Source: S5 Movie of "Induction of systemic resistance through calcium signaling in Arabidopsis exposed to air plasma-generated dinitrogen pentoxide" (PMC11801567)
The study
The authors use an air plasma device to make reactive gases (N2O5, NOx or O3), apply them to Arabidopsis thaliana plants, and examine calcium, plant damage and defence-related gene expression.

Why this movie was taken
It is the local-exposure experiment. A transparent film with a small hole covers the plant, so that N2O5 gas is directed at a single leaf while the whole plant is observed. The gas also contains low levels of NO2 and O3. The plant (Col-0 background, about three weeks old) expresses the calcium sensor GCaMP3 from the 35S promoter (green, brighter when cytosolic calcium rises). Single panel, fluorescence stereo microscope; images were acquired every 0.52 s according to the methods, but many frames in the file are repeats. The printed clock (min:s) runs from -00:06 to 09:54; zero is presumably the start of exposure. No scale bar is visible in the frames shown, and no label marks the targeted leaf.

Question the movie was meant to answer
Does cytosolic calcium change in the exposed leaf or elsewhere in the plant, and if so where, when and how?

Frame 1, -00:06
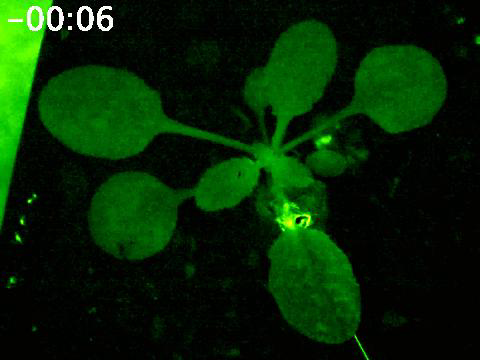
This three-week-old Arabidopsis rosette has leaves of several ages, each joined by its petiole to a short central stem, where their vascular strands connect. Through those veins, sugars, water, electrical changes and chemical signals can pass from one leaf to another. Resting plant cells hold cytosolic calcium near 100 nM by pumping it into the vacuole, ER and cell wall space, so opening channels lets it rush back in. GCaMP3, expressed throughout the plant, reports that rise by fluorescing more brightly. In wounded Arabidopsis, calcium rises in distant leaves about 20 s after a leaf is injured, relayed along the vasculature with the help of glutamate-receptor-like channels (PMC12411437). The experiment asks whether N2O5, a strongly oxidising and nitrating gas that forms nitric acid in water, raises calcium only in the leaf it touches or also in untouched leaves.

Six seconds before time zero, the plant appears to be at rest, with most blades sharing a dim, fairly even signal. One blade already carries faint blotches toward its tip and along one side, perhaps groups of cells with slightly higher calcium or more sensor. The slightly brighter centre probably reflects thicker, overlapping young tissue. One intense, ragged patch sits at the base of that same blotched leaf; being present before exposure, it cannot be a response to the gas, and may be glare or autofluorescence from the film or debris, though prior damage is possible. The targeted leaf cannot yet be identified.

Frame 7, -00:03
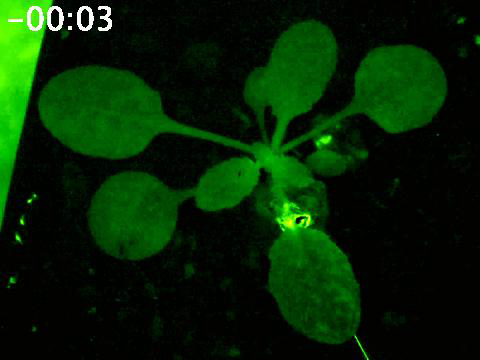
The plant stays at rest: over these three seconds no blade, petiole or vein brightens, so GCaMP3 gives no sign of calcium entry, with pumps presumably balancing the small inward leak. The faint blotches in the leaf with the ragged patch keep their places and their contrast. This quiet matters because touch alone raises calcium in Arabidopsis leaves, in waves spreading from the hairs (PMC8904797); any response to laying the film has apparently already subsided, unless the blotches are its remnant.

The blotched blade dims by about an eighth, most toward its tip, while the other large blades change by only a few percent. A loss of light over that leaf is likelier than a fall in already low calcium, but it means this blade's baseline is less steady than the others'. The intense patch at its base keeps its ragged shape and brightness. A spreading calcium wave would be expected to advance or fade, so a fixed source such as glare or autofluorescence remains more likely. Nothing yet shows which leaf lies under the hole.

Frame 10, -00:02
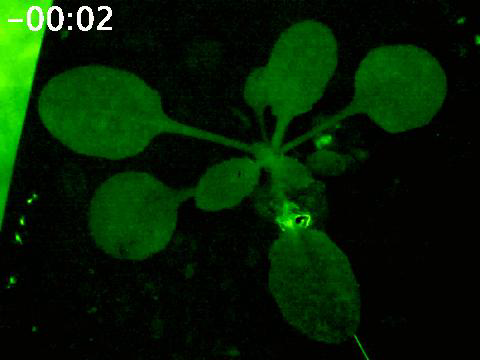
The plant is still at rest, with no calcium response before time zero. For about a second the scene dims, but unevenly: the leaf with the ragged patch loses around 40% of its signal, and more toward its tip, the young leaves near the stem about 30%, and the large lateral blade almost nothing. Sensor-free soil beside the darkest leaf dims as well, so this is a passing loss of light and not a fall in cytosolic calcium. Something has probably come between the light and that side of the plant, perhaps the gas outlet being moved into place; an object visibly crosses the plant just before time zero in the same study's ozone film. If so, the darkest leaf is the likeliest target.

The ragged patch dims too and keeps its outline and dark centre, without spreading into the blade or petiole. That fits a fixed bright source better than an advancing calcium wave, although lasting damage there remains possible. A later change confined to this leaf would have to exceed or outlast such shading to be read as calcium.

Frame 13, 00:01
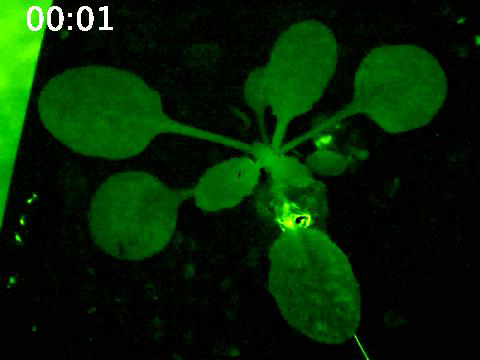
The plant shows no calcium response yet. Light returns after the brief shading, so every leaf brightens together with the soil, back to about its level before the dimming. The faint blotches in the leaf with the ragged patch look clearer than a moment ago, but they lie in the same places and have the same contrast as six seconds before time zero. They are therefore a resting feature of this blade and not cells responding to the gas. They may mark groups of cells with slightly higher calcium, more sensor or thinner tissue above them, and this view cannot tell which.

The short silence is informative. N2O5 probably has to reach wet surfaces or enter through stomata, and acid or oxidation has to build up before calcium channels open. No rise is convincing in the petioles or other leaves; a small leaf near the stem returns to its earlier brightness and no further. The heavily shaded leaf remains the likeliest one under the hole.

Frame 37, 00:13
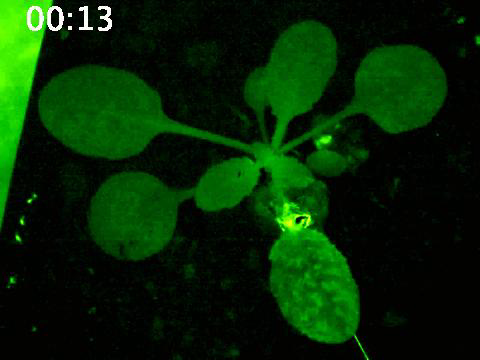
Calcium has now risen across one blade, the one with the blotches and the ragged patch at its base, making it almost certainly the exposed leaf. For about four seconds it stays at rest; then, from about 5 s, the blotches brighten sharply, strongest toward the tip and along one side. Fainter patches follow on the other side and toward the base. By 13 s the gaps between patches have filled in and the brightest have softened, so the blade is brighter but more even.

Cells thus respond at different times, and no single front leaves the midrib or the basal patch, which stays unchanged. The first sites are the ones that were slightly brighter before exposure, so those cells may have been closest to their threshold or most open to the gas. Calcium then rises in the cells between them, through later gas entry or cell-to-cell relay. A delay of several seconds fits accumulating chemical stress. Touch from the gas flow explains it poorly, because whole plants given dry air in the same study show no such early response, and touch waves elsewhere spread as rings from leaf hairs (PMC8904797).

The other blades and visible petioles stay near baseline, so no systemic signal is detectable yet.

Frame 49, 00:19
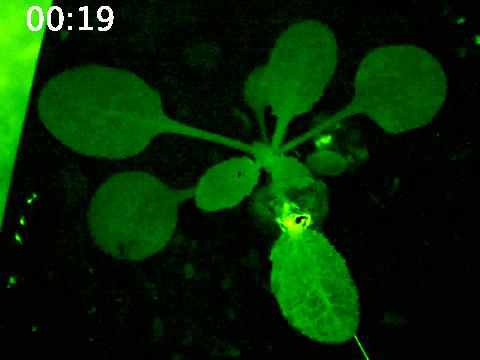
The calcium response in the exposed leaf has moved from scattered patches to the whole blade and now into its veins. By about 16 s the mottling has merged into a nearly even, raised signal, so most cells across the blade now have elevated cytosolic calcium. From about 17 s, the midrib and a net of smaller veins stand out, first in the half toward the tip. By 19 s the half-blade that fired first is already past its peak, while the other half and the base, next to the ragged patch, are still rising.

This order suggests that cells of the blade responded first and recruited cells along the veins. In wounded leaves, amino acids such as glutamate are released from damaged cells, open glutamate-receptor-like channels and are carried along the veins by bulk flow (PMC9586480); acid and oxidation from N2O5 might trigger something similar here, though gas acting directly on vein cells is also possible.

The first sign of a response outside this leaf appears at 18 to 19 s: the young leaf beside the stem begins to brighten, mainly in the half away from the stem. It is still weak enough that glow from the bright exposed blade could add to it. The older unexposed blades stay at baseline.

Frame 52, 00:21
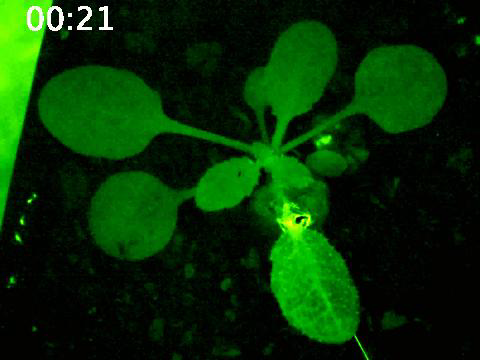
The exposed leaf's calcium response is shifting across the blade: the half that fired first is falling, while the other half, the base and the midrib are still rising two seconds after the veins stood out. In the half nearer the stem, the midrib can be followed further toward the base, so the vein response is probably still extending that way. Cells that admitted calcium first are probably clearing it first, whereas the later cells are still near their peak.

The signal is no longer confined to the exposed leaf. The young leaf beside the stem is now about a quarter above rest, and the next young leaf rises less. The older blades and the soil brighten briefly too, so part of this is a flicker of the scene, but it is only about a tenth in the older blades. In the young leaf the rise is strongest in the half away from the stem, and no front crosses its stem end. The timing, about 15 s after the exposed blade fired, matches the roughly 20 s that distant leaves need after wounding (PMC12411437). The ragged patch hides the junction of the exposed blade with its petiole, so the exit itself cannot be seen, and leaked gas remains possible for so close a leaf.

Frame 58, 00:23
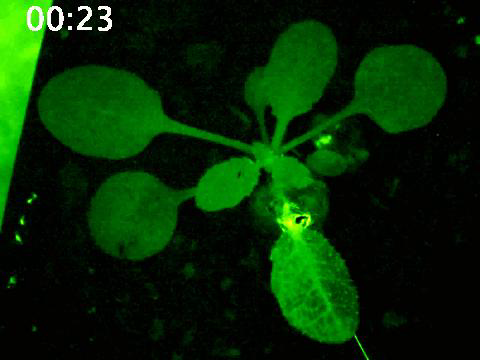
The exposed leaf is moving from a blade-wide calcium rise to one held mainly along its veins. Over these two seconds the tissue between veins dims, fastest in the half-blade that fired first, while the midrib and the vein loops toward the tip stay bright and stand out more sharply. The scene, soil specks included, also dims slightly, but that alone would not separate veins from the tissue between them.

Calcium pumps and exchangers are probably clearing the cytosol of blade cells, while cells along the veins started later or still admit calcium. Sensor desensitisation by acid is another possibility, since GCaMP dims at low pH. Small points persist on the dimming side, perhaps trichomes or small groups of cells still responding.

Outside this leaf, the scene flicker fades but the young leaf beside the stem stays raised, so its response is real. The large lateral leaf now joins: its petiole and the margins where petiole meets blade are brighter than at rest, while its tip is back at baseline. A start at the petiole end is what a signal arriving through the veins should give, and gas leaking under the film explains it less easily.

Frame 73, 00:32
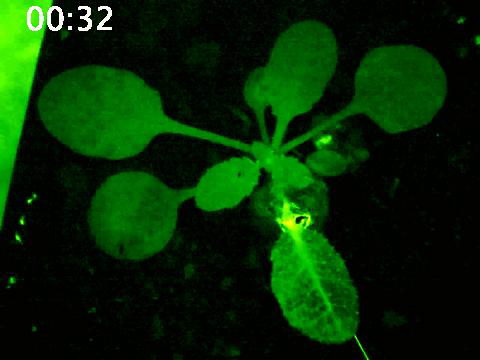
Calcium is now spreading through unexposed leaves. In the large lateral leaf a patchy front enters from the petiole side and moves toward the tip, so that by 32 s the rise covers most of the blade while the tip is still at rest. The neighbouring round blade brightens near its petiole and in patches in mid-blade, and a small round leaf behind the one opposite the exposed leaf rises from about 28 s. The first young leaf keeps climbing. Several leaves on different petioles responding within about 15 s fits a signal passing through the stem vasculature, probably chemicals moving with the xylem flow as in wounded plants (PMC9586480). No front is resolved along the petioles, which brighten along their length almost together.

In the exposed leaf the midrib strengthens in the half nearer the stem, until one continuous line runs into the ragged patch, as expected if midrib cells admit calcium one region after another toward the petiole. The half-blade that fired first falls below its level before exposure by about 25 to 28 s. Pumps alone should return cells to rest and no further, so acid quenching of GCaMP, early injury or a tilting blade probably contributes. Oxidative damage this fast is plausible: leaves given N2O5 for five minutes were browned as soon as exposure ended (PMC9231731).

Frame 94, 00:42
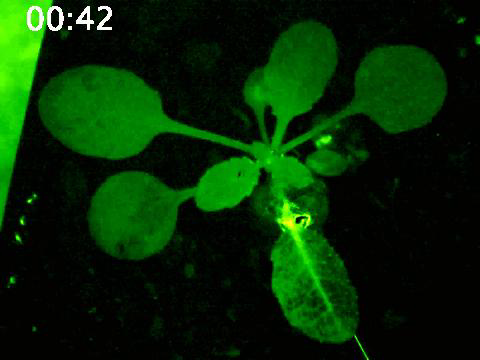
The calcium response is now plant-wide but selective. In the large lateral leaf the last gaps toward the tip fill in, leaving the blade about 30% above rest; the round blade beside it is raised by nearly a fifth, and the first young leaf by almost half. The small round leaf behind the opposite one brightens strongly, and the opposite leaf rises at its base only. The other round blade stays quiet and dims slightly, as leaves also do early in the same study's dry-air film. Such selectivity probably reflects which leaves share vascular strands with the exposed one.

The exposed leaf confines its own response largely to the midrib. In the half nearer the stem, the midrib strengthens and becomes a sharp line as the tissue beside it dims. One half-blade is already darker than before exposure apart from scattered points, whereas the other keeps a raised signal near the base and vein loops toward the tip, perhaps because gas delivery was uneven. Darkening below rest points to acid quenching or injury as well as calcium clearance. The blade has also narrowed by a few percent, possibly the first loss of turgor or curling. The midrib's raised signal is sustained, so it is not one brief pulse passing through.

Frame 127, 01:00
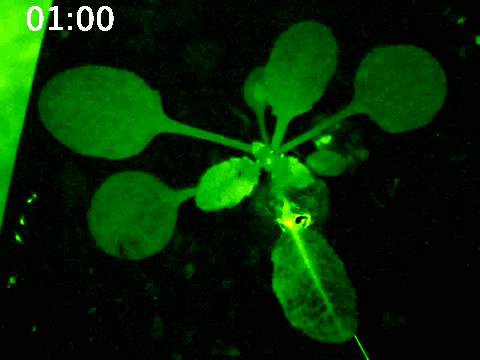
The young leaves around the stem now go through a second, much stronger calcium rise on top of their earlier one. In the leaf beside the stem, the margin facing the exposed leaf brightens steeply from about 45 to 50 s, and the rise then fills most of the blade by 60 s, leaving it almost twice as bright as at rest. A tiny central leaf and a third young leaf, on the other side of the stem, follow from about 50 s. The scene is steady over this interval, so this is not flicker. Two steps in one leaf suggest two inputs, perhaps a fast vascular signal followed by a slower chemical or local amplification; gas leaking under the film could add to the second step in leaves so close to the target.

The older responding leaves have reached a plateau. The lateral leaf stays evenly raised, while the round blade beside it and the small leaf behind the opposite one peak and begin to ease, so pumps are probably starting to match influx there. The opposite leaf is raised only near its base.

The exposed midrib peaks at about 50 to 55 s while its blade continues to fade and narrow.

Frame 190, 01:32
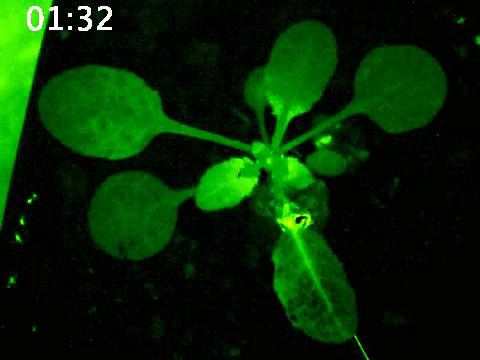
A stronger calcium rise now develops at the base of the leaf opposite the exposed one, while other leaves pass their peak. In that leaf calcium climbs where the blade joins its petiole from about 70 s, strengthening along both basal margins by 92 s while the tip stays at baseline. A basal start is what a signal arriving through the petiole veins should produce, and leaking gas explains it less easily.

The large lateral leaf keeps its raised average signal but loses its evenness: tissue between veins and at the tip dims, leaving bright patches along the veins. Blade cells there are probably clearing calcium while vein cells hold it. The round blade beside it falls back almost to rest, and the small leaf behind the opposite one also declines, so those two had transient responses of about a minute. The other round blade shows no rise at any point so far.

In the young leaf nearest the exposed one, the rise peaks at about 70 to 75 s, then eases toward the tip while the stem end stays high. The exposed midrib weakens, and the exposed blade is now about a tenth narrower than at the start, consistent with loss of turgor or curling.

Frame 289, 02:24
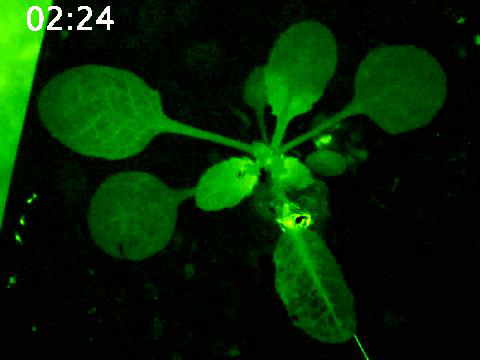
The older, unexposed leaves are shaping their existing calcium responses and not receiving a new wave. In the large lateral leaf the average signal barely changes, but from about 118 s a net of veins becomes clear across the blade. Vein cells there probably hold calcium while the tissue between them clears it, as expected if the veins delivered the signal.

In the leaf opposite the exposed one, the rise moves from the basal margins a little into the lower blade, peaks near 115 s and then softens. Its tip stays at baseline, perhaps because the signal weakens with distance or pumps limit its spread. The round blade beside the lateral leaf is back at its resting brightness, with faint central vein lines left behind. The other round blade stays quiet. Vein lines alone are weak evidence of gas signalling, because some leaves also show them by two minutes in the same study's dry-air film.

In the young leaves, calcium declines slowly but remains highest near the stem. The exposed midrib dims and loses its sharp edge without returning to rest, so recovery takes minutes. The exposed blade keeps narrowing, now by about a sixth at its broadest, which suggests continuing turgor loss or curling.

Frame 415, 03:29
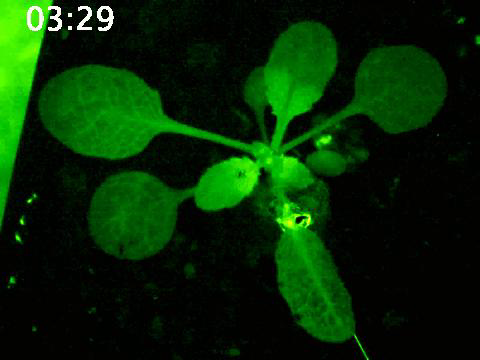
A second, slow rise now begins in several parts of the plant at once. From about 150 to 180 s the petioles, the stem, the leaf opposite the exposed one and, more weakly, the lateral leaf and its round neighbour stop declining and climb, while fixed bright specks change by only a few percent. The young leaves end their decline and turn upward too. In the opposite leaf the bright zone moves from the base further up the blade, with a clear boundary and a tip still near rest, so cells are probably being recruited one after another. Because leaves also brighten slowly over these minutes under dry air in the same study, the general part of this rise cannot be credited to N2O5.

In the exposed leaf the tissue between veins toward the tip brightens by half or more, which is why the midrib and vein loops lose contrast; the midrib itself hardly changes. That could be a second calcium rise in those cells, or GCaMP recovering from acid quenching. The blade is now more than a fifth narrower than at the start, consistent with turgor loss or curling, which could itself alter brightness, though it is too small a change in this minute to explain the gain.

The other round blade stays quiet.

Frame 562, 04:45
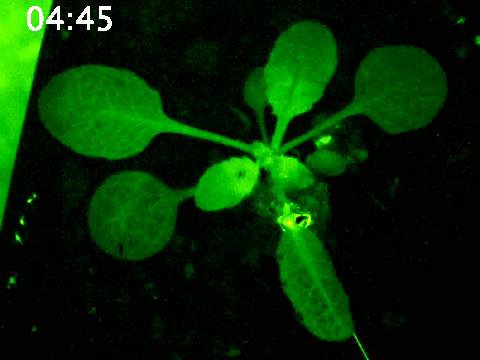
The slow second rise continues, and in the leaf opposite the exposed one calcium is creeping toward the tip. The step between its bright base and near-resting upper blade becomes a gradient over the whole interval: the middle of the blade gains about a fifth, the base slightly less, and the tip least. Cells ahead of the old boundary are probably being recruited by cell-to-cell relay or a diffusing signal; this is far slower than the earlier spread along the veins. Its midrib stays darker than the flanking tissue, so the lasting rise is mainly in blade cells, unless the midrib's thickness hides it.

The lateral leaf and the young leaves also brighten slightly, so influx there still exceeds removal. The lateral leaf's vein net softens because the tissue between veins is catching up. The round blade beside it keeps a faint vein pattern at a steady level.

In the exposed leaf, the midrib and a net of veins toward the tip remain faintly raised, without a new wave. Its blade narrows further, to about 70% of its starting breadth, and its margins look more scalloped, strengthening the case for turgor loss or curling, perhaps from acid or oxidative membrane damage.

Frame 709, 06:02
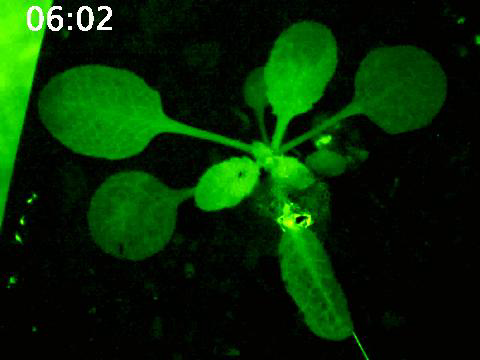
The opposite leaf keeps recruiting cells, and calcium is evening out within it from below. Its base holds steady while the middle of the blade gains another seventh and the tip a little, so the gradient flattens because the upper cells rise and not because the base recovers. Its dark midrib also loses contrast. Weak cell-to-cell spread probably still carries the signal upward, with influx and pumping roughly balanced at the base.

The lateral leaf climbs slowly, mainly in the half toward its petiole, and its veins blur into a diffuse raised signal, which suggests that blade cells are rising to match the veins. The young leaves gain slightly and remain the brightest. The round blade beside the lateral leaf holds a faint vein pattern near its resting level; the other round blade remains quiet. Slow brightening of this kind also appears under dry air in the same study, so only the base-to-tip spread in the opposite leaf looks like a continuing response to the distant exposure.

The exposed leaf's midrib and tip veins persist with little change. Its blade narrows again, by about a tenth in this interval, consistent with continuing turgor loss or curling. Tilting tissue could also blur its veins.

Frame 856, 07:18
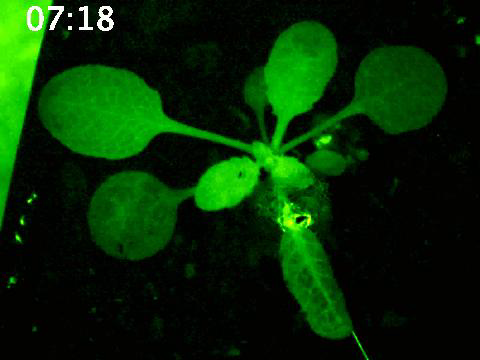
The slow second rise reaches its plateau, and no new calcium wave appears in these 76 s. The young leaves and the base and middle of the opposite leaf level off at about 6:40 and then barely begin to ease, so pumps there are starting to match influx. Calcium still edges upward at the opposite leaf's tip and in the lateral leaf, the last tissues to be recruited. The opposite leaf's base-to-tip gradient is therefore shallow, the young leaf beside the stem is nearly even but still bright, and the lateral leaf's veins are almost lost in its raised blade.

In the exposed leaf, the midrib and vein loops stand out a little more. The tissue between them keeps its signal while the midrib gains a few percent. Renewed influx into vein cells is possible, but without an advancing front, veins becoming easier to see as the blade curls or thins is at least as likely. The blade narrows by less than a tenth, so any turgor loss is progressing slowly. The distant leaves keep their shape, which suggests that they received a signal without comparable injury.

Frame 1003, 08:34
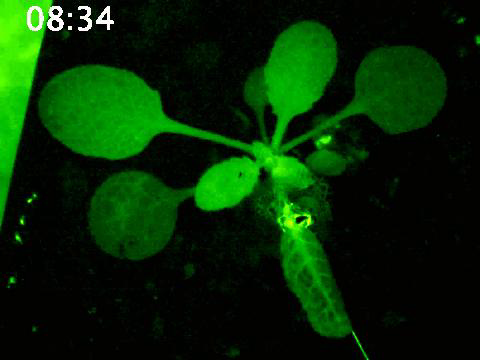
The exposed leaf is now separating into persistent veins and dimmer tissue between them, while the distant leaves even out. Over these 76 s the scene dims by several percent; the islands between veins fall by no more than that, but the midrib holds its brightness and strengthens near the base, so the contrast comes mainly from the veins. No front travels along them, so this is unlikely to be a second calcium wave. Vein cells could be holding or slowly admitting calcium, or collapse of the blade around them could make deeper veins easier to see. The blade narrows by more than a tenth in this interval and is now about half its starting breadth, which favours collapse or curling. N2O5 exposures of 40 s or more are known to injure Arabidopsis leaves within hours (PMC9231731), but cell death cannot be confirmed here.

In the lateral leaf, veins blend into a more even, still raised blade signal. The opposite leaf's gradient nearly disappears, because its base falls while its tip still rises. Pumps are probably winning first where calcium rose first. The young leaves ease slightly more than the scene dims but stay brightest, so recovery has begun there and remains incomplete more than eight minutes after exposure began.

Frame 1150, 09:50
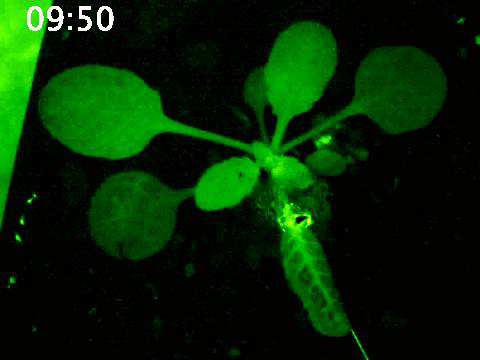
The plant ends the movie with calcium slowly falling in its brightest leaves and no new wave. The young leaves lose about a tenth and the opposite leaf's base nearly as much, somewhat more than the fixed specks in the scene, while the lateral leaf and the opposite leaf's tip hold. The opposite leaf is therefore almost even from base to tip. All of these remain about 40 to 60% brighter than before exposure, although slow brightening under dry air in the same study means not all of that is due to the gas. The round blade beside the lateral leaf is no longer above rest.

In the exposed leaf, the midrib brightens and looks broader near the base, and the islands between the veins sharpen, including near the tip. The blade now covers about half its starting area. Without an advancing front, collapse or injury of the blade around its veins explains this better than a new vascular calcium rise.

Over the whole movie, calcium rose in the exposed blade from about 5 s, then along its veins, and from about 18 to 25 s in young leaves, the lateral leaf and a round blade. That order fits a vascular signal like the one after wounding, although leaked gas remains possible for the nearest leaves.

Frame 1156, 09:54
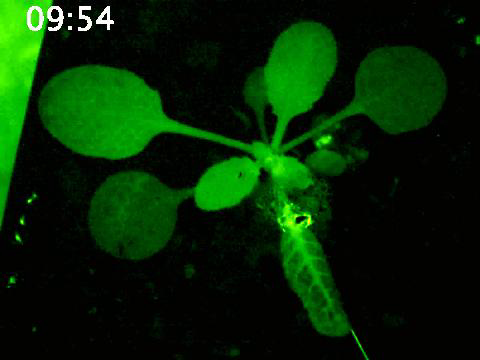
The plant does not visibly change in these last four seconds. The young leaves near the stem stay brightest, the lateral and opposite leaves keep their even, moderate signal, and the faint vein pattern in the round leaf beside the lateral one varies only within flicker. No blade, vein or petiole starts a new calcium rise, so any remaining influx is probably almost balanced by the pumps.

In the exposed leaf, the midrib and side veins still frame the same dark islands. This stability fits slow injury or a lasting loss of GCaMP signal between the veins better than a travelling calcium wave, but a steady calcium difference between veins and blade cannot be excluded. The sensor reports brightness at a single wavelength, so it cannot separate low calcium from acid quenching or cell damage. The movie therefore ends before showing whether the distant leaves fully recover or the exposed tissue survives.

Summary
Plant cells keep cytosolic calcium low by pumping it out, so opening channels raises it quickly; GCaMP3 reports this by brightening. The plant was at rest before time zero, although one blade already carried faint blotches. From about 5 s calcium rose in those blotches, filling the blade by about 16 s. Veins stood out from about 17 s. Tissue between them dimmed, in one half to below its resting level by 28 s, while the midrib rise progressed toward the petiole and peaked at 50 to 55 s. Outside this leaf, a young leaf rose from about 18 s, and a front crossed the large lateral leaf from petiole to tip between about 23 and 38 s. The neighbouring round blade rose over the same period and was back at rest by about 100 s. The young leaves rose again, more strongly, from about 45 s, and the opposite leaf from its base at about 70 s. After a partial decline, most of these leaves brightened slowly again from about 3 to 7 min, as calcium crept up the opposite leaf; slow brightening also occurs in the dry-air film. The other round blade stayed quiet. At 09:54 the young, lateral and opposite leaves remain clearly above rest. The exposed blade narrowed throughout, to about half its width. The pattern fits a signal carried through veins, but its carrier is unknown.

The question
Largely answered. Calcium rises in the presumed exposed leaf from about 5 s (00:13, 00:19) and persists in its midrib (01:00). It also rises in selected other leaves from about 18 to 25 s (00:23, 00:32), close to the 20 s reported for wounded Arabidopsis (PMC12411437). The entry from the petiole side in the lateral leaf, the basal start in the opposite leaf and the selectivity favour a systemic signal over leaked gas, which remains possible for the nearest leaves. No front was resolved in the stem or along petioles, and the targeted leaf is unlabelled. The dry-air whole-plant film shows no early response, so gas flow alone is an unlikely cause. NOx and O3 films of the same study do show early rises, so traces of those gases cannot be excluded. Late brightness in any leaf is less certain: dry air also causes slow brightening, and the exposed leaf may reflect injury or pH.

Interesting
1. Distant leaves responded selectively: one round blade rose within 30 s and recovered, while the other never responded. Shared vascular strands could explain this. The selectivity is fairly certain, its cause is not. Test by numbering the leaves, exposing different ones, and repeating with sealed films and in *glr3.3 glr3.6* mutants.

2. Distant leaves responded in two or more phases. The young leaf beside the stem rose at about 18 s and again at 45 s, and the opposite leaf stayed bright only at its base for two minutes before the rise crept to its tip (04:45, 06:02). A fast signal in the xylem followed by slow relay between blade cells could explain this; wounded plants need CNGC2 and CNGC4 for spread beyond the veins (PMC12411437). Moderate confidence, because dry air also brightens leaves slowly. Test with local dry-air controls and *cngc2* or *cngc4* mutants.

3. The exposed blade darkened below rest in one half within 30 s and then narrowed steadily (00:32, 09:54), while its veins stayed visible. Leaves in the O3 film darken and shrink in a similar way, leaving bright midribs. Cells there may lose turgor or die, with veins surviving longer; curling or acid quenching is also possible. The narrowing is certain, the injury uncertain. Test with side-view imaging, viability stains, ion leakage, and a pH sensor or ratiometric calcium sensor.

